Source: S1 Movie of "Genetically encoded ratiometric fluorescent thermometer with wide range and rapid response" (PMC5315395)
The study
The authors build gTEMP, a genetically encoded temperature indicator made of two separately expressed fluorescent proteins, Sirius (strongly temperature-dependent) and mT-Sapphire (weakly temperature-dependent), and test it in solution, in cultured cells and in a living fish embryo.

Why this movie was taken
It is the in vivo test. Medaka (Oryzias latipes, OKcab strain) embryos were injected with gTEMP mRNA at the one-cell stage, freed from the chorion 24–30 h after injection, and embedded in low-gelling agarose to reduce movement. The medium was at 25°C. Single panel: pseudo-coloured mT-Sapphire/Sirius emission ratio; a higher ratio is meant to report a higher temperature. No colour scale is visible in the supplied frames, so which colours mean a higher ratio is not certain. Both emission channels were captured simultaneously through a 4× objective, 500 ms exposure, one image every 5 min for 15 h (printed clock, h:min, 00:00 to 15:00). Scale bar 250 µm.

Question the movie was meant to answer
Can the gTEMP signal be followed in a living embryo over many hours, and how do the ratio and the embryo look across space and time?

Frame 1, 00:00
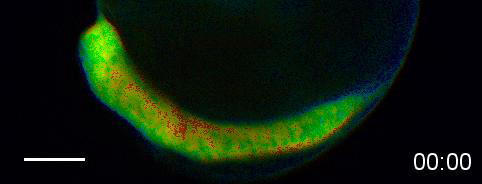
The subject is a living medaka embryo about a day or more after fertilisation, its body axis wrapped around a large yolk. In medaka at this age the neural tube is forming and somites begin to appear, while the yolk cell feeds the embryo beneath a thin cellular covering. Injected mRNA makes embryonic cells translate Sirius and mT-Sapphire; warming dims Sirius far more, so the mT-Sapphire/Sirius ratio should rise. Fish embryos make little heat and lose it quickly to water, so this one should sit close to the 25°C medium. The 15 h test asks whether the ratio stays readable while the embryo develops.

At 00:00 the axis is already a continuous, thick band of expressing tissue, blunt at one end and tapering at the other; head and tail cannot be assigned securely yet. The yolk interior is nearly dark and its covering gives only a faint rim, so the reporters are concentrated in the embryo proper. The ratio already differs along the body: the tapered end lies furthest to one side of the scale, the blunt end less so, and the mid-axis furthest to the other, where speckle collects, mainly toward the yolk. Tissue depth or unequal reporter levels explain such zones more easily than lasting local heating. A stripe along the outer margin near the tapered end is matched by opposite fringes on edges facing the other way, as a small offset between the two channels would give. Without a scale, which differences mean a higher ratio is unknown.

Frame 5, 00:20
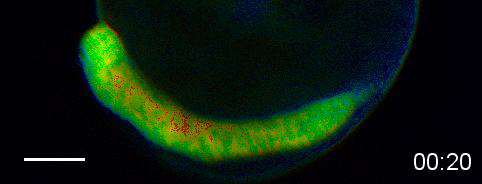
The embryo keeps its overall form over these 20 min but shifts slightly against its yolk. The tapered end looks rounder and stands a little further from the yolk rim, and the blunt end is also rounder. That is too little, too soon to call axis growth. A small roll or settling in the agarose is more likely; rhythmic contractions of the yolk's surface layer, known in medaka at about this age, could contribute, but no contraction wave is visible at 5-min sampling.

The ratio shifts slightly in the same direction along the whole axis, toward the values the tapered end already holds. The step is small, but the mid-axis speckle, which marks the opposite extreme of the scale, falls by more than half. Real warming or cooling of the whole embryo could do this, and so could unequal maturation, turnover or bleaching of two separately made proteins, so its cause is open.

The ratio stripe along the outer margin near the tapered end fades and is almost gone by 00:20. Heat crosses tissue this thin in well under a second, so a slowly fading marginal stripe is unlikely to be a cooling hot or cold spot. A changed viewing angle or slight channel misalignment at the edge fits better, on top of the general shift.

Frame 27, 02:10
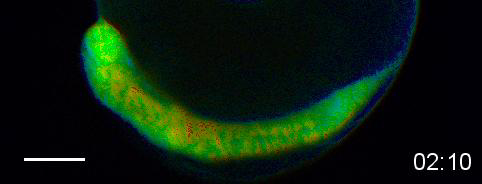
The embryo's tapered end moves back and forth on the yolk, and it also makes a net advance. It draws out along the yolk rim at 00:40, rounds up by 00:55, extends again by 01:15, shortens by 01:35 and is drawn out again at 02:10. Beneath these reversals its contour ends roughly 65 µm further along the yolk than at 00:00. Markings in the trunk slide the same way between about 00:30 and 02:00, some 25 µm nearer the blunt end and about 45 µm nearer the tapered end, while the blunt end hardly moves. The reversals favour rhythmic contractions of the yolk's surface layer, and the graded slide suggests that the axis is also being stretched or is lengthening; repeated rolling remains possible, and 5-min sampling cannot give the true rhythm.

The ratio moves further in the same direction along the whole axis, by about two fifths of the starting difference between trunk and tapered end. The tapered end's own ratio patch becomes more obvious, but it keeps roughly the same offset from the trunk, so this is mainly the body-wide drift. The mid-axis speckle almost disappears as that region leaves the extreme of the scale. The marginal ratio stripe returns and fades with posture, evidence against local heat.

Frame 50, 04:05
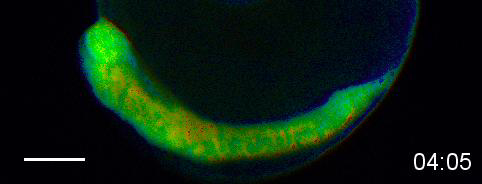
The embryo's tapered end is still being pulled and released against the yolk, but it now also takes on a lasting change of form. Its tip varies until about 03:10; from 03:25 the yolk-facing contour keeps a shoulder, sharp at 03:45 and a rounded bulge by 04:05. This is probably tissue gathering into a tail bud, perhaps with Kupffer's vesicle forming beneath it, although no lumen is resolved and a held contraction or slight roll could also cause it. Faint, repeated cross-bands in the neighbouring axis suggest somites; the clearest keep their place through this interval, so they belong to the tissue. Together these features tentatively make the tapered end the tail and the blunt end, which changes little, the head.

The reporters remain readable. The ratio still creeps in the same direction in most of the axis, but much more slowly than in the first two hours. The marginal ratio stripe persists through varied tail shapes and strengthens beside the shoulder. Changing edge geometry or channel misalignment explains it better than lasting local heat.

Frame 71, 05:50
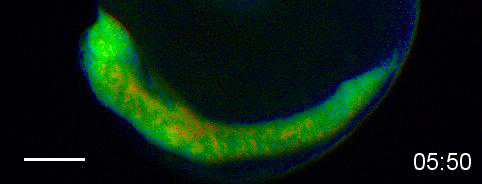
The embryo keeps its shoulder near the presumed tail tip for the whole interval, which favours lasting tissue reorganisation, probably a tail bud, over a brief contraction. The yolk still seems to deform it: the shoulder flattens around 05:00 and sharpens by 05:15. Yet by 05:50 it lies roughly 30 µm nearer the tip than at 04:05, while the cross-bands of the trunk hold their places. That points to slow growth or rearrangement confined to the tail end rather than the whole axis sliding on the yolk. No Kupffer's vesicle lumen is resolved. Cross-bands in the neighbouring trunk recur in several frames, clearest around 04:40 and about 40 µm apart, strengthening the case for somites, though I cannot count new ones.

At the presumed head, a dim lobe stands out on the outer side from about 04:40, and by 05:50 the tip is more pointed. Optic vesicle growth could produce such a lobe, but so could a slight roll or pull from the yolk covering.

The marginal ratio stripe persists to 05:30, then weakens by 05:50 as the tail shifts, again favouring geometry over heat. The ratio drifts a little further in the same direction along nearly the whole axis, head and tail included.

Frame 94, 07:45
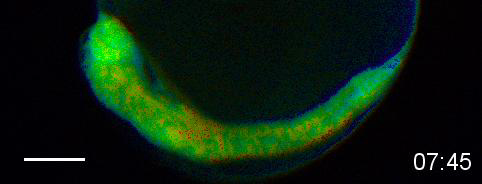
The embryo now lengthens tailward along its trunk as well as at its tip. The shoulder of the presumed tail bud moves little until 06:30, is clearly nearer the tip by 06:50, and ends roughly 60–80 µm further along the yolk at 07:45. From about 06:15 the trunk's cross-bands also start sliding tailward, by about 25 µm in the anterior trunk and 50 µm at the tail base, while the presumed head moves by little more than 10 µm. A slow roll or slide would carry the axis more evenly, so this graded shift favours stretching of the axis by posterior growth and cell rearrangement. The cross-bands become more regular and reach closer to the tail by 07:25–07:45, as expected if somites are added from front to back, but I cannot count individual additions.

On the yolk-facing side behind the presumed head, a dark slit opens from about 07:05 and persists. It may be a space between the axis and flanking tissue; its identity is unresolved. The outer head lobe also remains, favouring real structure, possibly an optic vesicle, over a brief distortion.

The slow ratio drift pauses in head and tail and slips back slightly in the trunk, whose signal also dims as it stretches. That accounts for the small return of mid-axis speckle; the marginal stripe returns too. Because the regions do not move together, thinning or depth explains this better than a change in the embryo's temperature.

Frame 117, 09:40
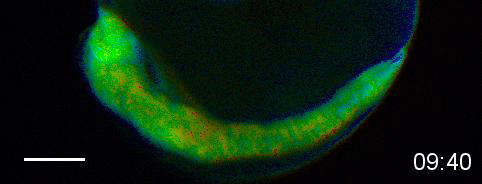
The embryo continues to lengthen tailward while its trunk segments. The shoulder of the presumed tail bud advances unevenly, with little net gain between 08:05 and 08:40 and a clearer advance from 09:00, and by 09:40 it lies very roughly 30–70 µm nearer the tip than at 07:45. The trunk's cross-bands slide tailward by a further 20–30 µm, most near the tail, while the presumed head stays put. This second held, graded shift strengthens posterior growth and cell rearrangement over a passing yolk contraction, though the yolk's pull probably makes progress uneven. Cross-bands stay regular in the trunk, consistent with somites, but I still cannot count additions.

The slit beside the presumed head persists and becomes better defined, so it is probably a real space, and the faint sheet bordering it spreads about 50 µm further over the yolk. In medaka of about this age, an early body cavity forms beside the head, making that one candidate.

A faint, rounded structure over the yolk returns by 08:20, is strongest near 08:40 and largely recedes by 09:40. It had come and gone several times between about 04:20 and 07:00, so it is recurrent, possibly an oil droplet or a yolk surface that bulges and relaxes.

Mid-axis speckle stays sparse. The ratio drift resumes weakly in the mid-axis but not in the trunk, and the marginal stripe varies.

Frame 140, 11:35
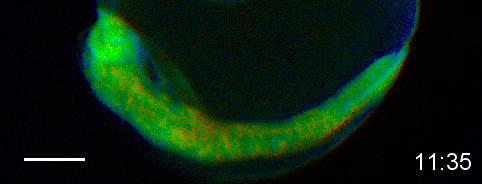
The embryo's tail end fills out: the thin taper seen at 09:40 is replaced by a thicker, blunter tip against the yolk rim by 11:35. Near the rim it thickens from about 70 to 100 µm, and its shoulder advances roughly 75 µm. It still alternates slightly, blunt at 10:20 and 10:55 and more drawn out at 10:00 and 10:40, so the yolk's pull probably continues, but the swings are smaller than in the first hours. The lasting gain in bulk near the tip fits tail bud tissue moving posteriorly, but because the tail meets the yolk's visible edge, growth curving out of view would be missed.

Beside the presumed head, a faint sheet bordering the slit keeps spreading over the yolk, clearest at 11:15–11:35. This supports a developing body cavity with a thin cellular covering, though a slight roll could expose more of it. Trunk cross-bands look blurred by 11:35, more likely from tilt or focus than from loss of somites.

The marginal ratio stripe lengthens and shortens as the tail shifts, and the inner tail keeps its own ratio. Neither indicates local heating. The ratio in head, neck and mid-axis drifts slightly further in its earlier direction while the trunk's hardly changes, so the drift is not uniform here.

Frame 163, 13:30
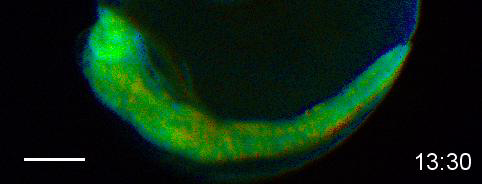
The embryo keeps remodelling the spaces beside its presumed head. The original slit, flush against the axis, narrows from about 12:15, is still distinct at 13:10 and is much reduced by 13:30. The faint sheet outside it spreads about 40 µm further over the yolk and gains a thin, curved outer border from about 12:50. From about 12:55 a second, fainter gap appears within the sheet, further from the axis, and both gaps are visible side by side to 13:30. Continued spread of the early body cavity, with its covering lifting off the yolk, would fit. In medaka the heart tube forms nearby at roughly this age, but I see no heart here, and 5-min sampling could not follow a beat. Tissue growing across the slit, or a slight roll, could also hide it.

The presumed tail thickens only a little more near its tip, by about 10 µm, and levels off by 13:30.

The ratio now shifts again in the same direction along nearly the whole axis: head, neck, mid-axis, trunk and tail all move. The tail's distinct ratio fills more of its width mainly because of this, with only a slightly wider offset from the trunk. A real change in the embryo's temperature would move all regions together, but so could unequal ageing or bleaching of the two proteins, and the movie has no control to separate them.

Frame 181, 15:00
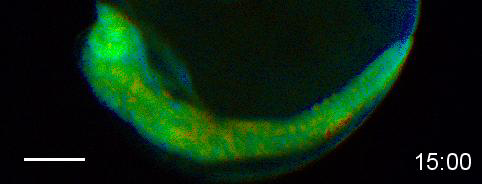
The embryo ends the recording with a clearer space beside its presumed head. From 13:45 the outer border of the faint sheet gains signal near its trunkward end, and by 14:30 it is a thick band separated from the axis by a dark gap that deepens to 15:00. This is the outer gap that had lain beside the original slit; the slit itself is gone by about 14:00 while the outer gap widens, so one space is replaced by its neighbour rather than reopened. Continued expansion of an early body cavity, with cells gathering in its wall, would fit; a slow roll could also bring that wall into view. No heart is resolved.

The presumed tail hardly changes in thickness and the trunk's cross-bands stop sliding tailward, so visible lengthening has nearly stopped, perhaps because the tail now curves out of view. Fine cross-bands reach nearer the tail by 15:00, consistent with continued somite formation. The presumed head's outline has enlarged by about a third since 00:00, through growth or a slow roll.

The marginal ratio stripe shrinks to a short patch. The ratio is nearly steady over this last stretch, but over 15 h head, neck, mid-axis, trunk and tail have all moved in the same direction, the trunk ending beyond the value the head began with. The reporters remain readable, but neither this shared drift nor local differences can be read as temperature here.

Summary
A medaka embryo develops as a band of cells wrapped around a yolk that feeds it. Its cells translate injected mRNA into Sirius and mT-Sapphire, and warming dims Sirius more, so their ratio should follow temperature. In the first two hours the presumed tail stretches and rounds up reversibly, probably pulled by rhythmic contractions of the yolk's surface layer, although rolling is possible, and it also advances about 65 µm. From 03:25 a lasting shoulder forms there, probably a tail bud, and creeps tipward while the trunk holds still. From about 06:15 the trunk's cross-bands, probably somites, slide tailward, further the closer they lie to the tail, while the presumed head hardly moves; the slide slows and nearly stops after about 13:00. The tail end thickens from about 70 to 100 µm between 09:40 and 11:35. Beside the presumed head, a slit opens from about 07:05 and closes by 14:00; a second gap outside it appears near 12:55 and gains a thick outer wall by 14:30. Axis growth and cross-bands support the head and tail assignments, but no organ confirms them. The ratio of the whole axis drifts in one direction, fastest in the first two hours and again between 11:35 and 13:30.

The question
The movie answers partly. It shows clearly that the gTEMP signal can be followed: the axis is readable at 00:00, 07:45 and 15:00 while the embryo keeps developing. Across space, the tail, head and trunk already differ at 00:00 and keep that order; the tail's offset from the trunk widens only modestly later. A marginal stripe comes and goes, and edges facing opposite ways carry opposite fringes, as a small channel offset would produce. Heat spreads too fast for such small patches to persist easily. Across time, almost every part of the axis shifts the same way, by nearly the starting difference between trunk and tail. The faint yolk signal shifts with it at first but returns by 15:00, so this is not simply a change in the display. With no visible scale, no imposed temperature change and no temperature-insensitive control, the movie cannot show whether that drift is temperature or how accurate the reporter is here.

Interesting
First, the whole-body ratio drift is the movie's largest ratio change. I am confident of the drift, not of its cause. A change in the medium's temperature would move all regions together, but two separately translated proteins can also mature, bleach or turn over at different rates; in embryos carrying fused tandem timers, whose two proteins mature at different rates, the ratio reflects protein age (PMC4725204). A thermometer in the agarose, or a temperature-insensitive pair made from the same kind of mRNA, would separate these.

Second, reversible tail stretching suggests that yolk-layer contractions deform the axis, and the swings shrink as the axis lengthens. I am moderately confident of the lengthening, because trunk displacement is graded from head to tail, and less confident of the pull. Imaging every few seconds with a membrane label, then blocking contraction, would separate pull from rolling. It would also show whether the pull affects elongation.

Third, one gap beside the presumed head closes while a neighbour outside it widens and gains a thicker wall, as a sheet spreads over the yolk by about 100 µm from 07:30. It could be an early body cavity whose lining gathers cells, perhaps near the forming heart. I am confident that there are two gaps, but not of their identity. Confocal sectioning with membrane and cardiac reporters would identify the wall and show whether fluid fills the space.

